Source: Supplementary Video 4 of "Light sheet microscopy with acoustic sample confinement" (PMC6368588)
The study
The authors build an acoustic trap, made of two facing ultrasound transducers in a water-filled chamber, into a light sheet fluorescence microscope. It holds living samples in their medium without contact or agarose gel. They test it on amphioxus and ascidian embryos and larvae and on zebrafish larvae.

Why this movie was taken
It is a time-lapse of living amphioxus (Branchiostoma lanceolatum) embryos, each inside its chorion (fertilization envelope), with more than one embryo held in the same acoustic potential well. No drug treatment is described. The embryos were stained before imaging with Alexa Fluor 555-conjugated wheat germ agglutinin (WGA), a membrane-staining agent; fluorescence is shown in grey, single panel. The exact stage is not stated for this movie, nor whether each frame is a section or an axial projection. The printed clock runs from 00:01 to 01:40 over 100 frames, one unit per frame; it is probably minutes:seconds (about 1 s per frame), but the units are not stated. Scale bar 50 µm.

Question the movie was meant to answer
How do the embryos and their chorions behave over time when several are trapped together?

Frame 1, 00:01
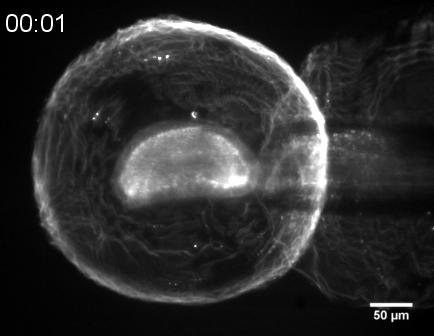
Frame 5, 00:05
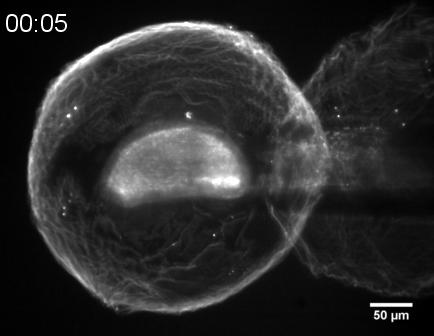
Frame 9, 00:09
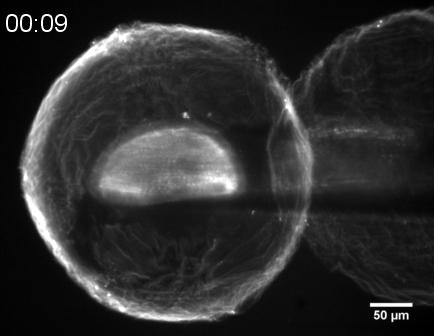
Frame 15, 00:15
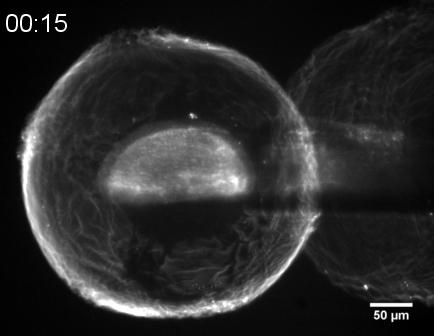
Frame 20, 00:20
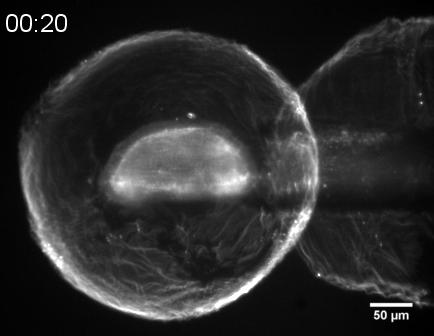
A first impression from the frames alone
The embryo resists being dragged round by its rotating envelope but seems free to spin about one perpendicular axis. Seen: the chorion makes about two and a half turns while the embryo's flat side keeps its direction within several degrees. The embryo's surface speckle creeps toward the neighbour across a nearly fixed outline. Established: inertia is negligible at this scale, so viscous perivitelline fluid should drag a torque-free body round with the wall. Inference: something fixes the direction of the flat side while leaving spin about the convex-to-flat axis free. Acoustic alignment of a disc-like body or a gravitational torque would do this. Cilia or drag from a tilted wall could drive the spin. The wall turns mainly about the viewing axis and the embryo about an axis lying in the image, so the two motions probably have different torques.

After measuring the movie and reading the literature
Sound-held embryo spins, but only about one axis
In one movie, a lancelet embryo in a sound trap keeps its flat face roughly square to the sound beam while its envelope turns about 2.6 times, yet its surface texture shows that it also turns roughly half a revolution about the beam axis, which the authors' phrase 'fixed orientation' leaves out.

No movie switches the field off, tilts the chamber or images volumes, so what holds and what turns the embryo is inferred. The motion itself was measured, in one embryo.

A lancelet embryo normally turns inside its fertilization envelope by cilia (PMC8174843). Here the envelope turns through about 945 deg in 100 frames, period about 38 frames, while the embryo's flat face stays within about 12 deg of horizontal. This half is real but already printed: the source paper says embryos kept a fixed orientation in the trap while cilia turned the chorion.

The second half qualifies that statement. Surface speckle crosses the embryo rightward inside a nearly constant outline at about 2 px/frame, faster in the middle than at the sides, and this survives removal of static pattern at lags 1-4. The same method recovers a simulated turning body (2.16 against 2.20 px) and reads near zero for two nearly still embryos, with a noise floor of about 0.3-0.5 px. The total is about 210 deg about the convex-to-flat axis. A bright body above the dome swings across the midline roughly in step (R2 0.91), but prefers 1.47 times the speckle rate, and the speed profile is not an exact fit to a rigid sphere. The amount is therefore approximate.

The apparatus suggests why that axis is special. The transducers face each other horizontally, perpendicular to both objectives, so the sound axis should be image y, the spin axis. A flattened body in a field symmetric about one axis has a preferred tilt but no preferred angle around the beam (established physics; restoring torque). Gravity is disfavoured: it has no component along image y, and the face points up in three movies and down in one. Mean tilt from the expected plane is 10 deg or less in 4 of 4 embryos, though one reaches 20 deg.

Spin does not clearly repeat: 1 of 5 embryos. Supplementary Video 3 drifts leftward fairly consistently, but its mean equals that of a control embryo. In Videos 1 and 2 the envelopes are nearly still and no spin is seen.

The drive is open. Cilia are likeliest. Drag from a tilted envelope axis remains possible: spin rate recurs at the envelope period, but the two speeds correlate only at p about 0.10 and overlapping walls hide the tilt.

The result is a modest refinement of a published remark: in this embryo the trap held tilt but not turning about the sound axis. A field-off test, volume imaging and deciliated embryos would decide the cause.

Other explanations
1. Gravity fixes the flat face (about 8%). For: an uneven body can self-right. Against: both objectives dip at about 45 deg and the transducer axis is horizontal, so gravity has no component along image y; both signs of orientation occur. Untested: tilting the chamber.
2. Wall contact or neighbour holds the embryo (about 12%). For: embryos lie near the chorion in SV1/SV3. Against: in SV4 it sits clear of the wall in projection; depth is unseen.
3. Drag from a tilted wall axis drives the spin (about 25% as drive; compatible with acoustic alignment). For: spin rate recurs at the chorion period (r=0.72 at lag 38) and correlates with chorion speed r=0.41, circular-shift p about 0.10. Unresolved: wall patches above and below the embryo have unequal speeds (-9 to -13 against +4 to +9 px/frame), but front and back walls overlap and the centre is uncertain.
4. Acoustic streaming or viscous torque drives the spin (about 15%). Against: no clear spin in SV1/SV2 in the same trap type. Field settings per movie are not given.
5. The flow is not whole-body rotation (about 8%): illumination artefact, or surface sliding. For: imperfect speed profile and marker rate. Against: synthetic and real controls; light stripes are horizontal and cannot mimic sideways flow.

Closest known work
PMC6368588 (opened), nearest: the source paper. Same: embryo held, chorion turns, trap blamed. Differs: says orientation is fixed. Left as new: spin about the sound axis in 1 embryo.
PMC10944478 (opened, passages): acoustic restoring torque orients zebrafish larvae and spheroids, minor axis along the steepest trap stiffness. Same: alignment principle. Differs: deliberate control with orthogonal waves, no ciliated body or turning envelope.
PMC8174843 (opened, passages): amphioxus embryo rotates in its envelope by cilia. Differs: no trap, no axis given.
PMC10784511 (abstract only): prolate particles aligned by acoustic torque; travelling wave, passive.
PMC4559763 (abstract only): levitated zebrafish embryos; development.

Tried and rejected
SV3 spin: mean -0.30 px/frame at lag 4, steps leftward/zero/rightward 64/27/5, but SV2 right reads -0.33 mean (median 0, 24/25/7) and a static synthetic -0.15 to -0.46, and SV3 blocks fade or reverse after frame 48-64; I no longer count it as a repeat. The earlier ranking of spin against chorion speed across movies is dropped for that reason. Rejected methods: mask orientation, threshold edges that ran into the neighbour, in-plane polar rotation for SV1-SV3, which returned about zero although the SV3 chorion moves (pattern recurrence near 72 frames used instead, sampled coarsely there, r=0.31). SV1/SV2 block means with large values come from outline jumps or a change of view. Wall-tilt test inconclusive. Spin-to-chorion coupling p about 0.10. Literature searches found no report of this spin.

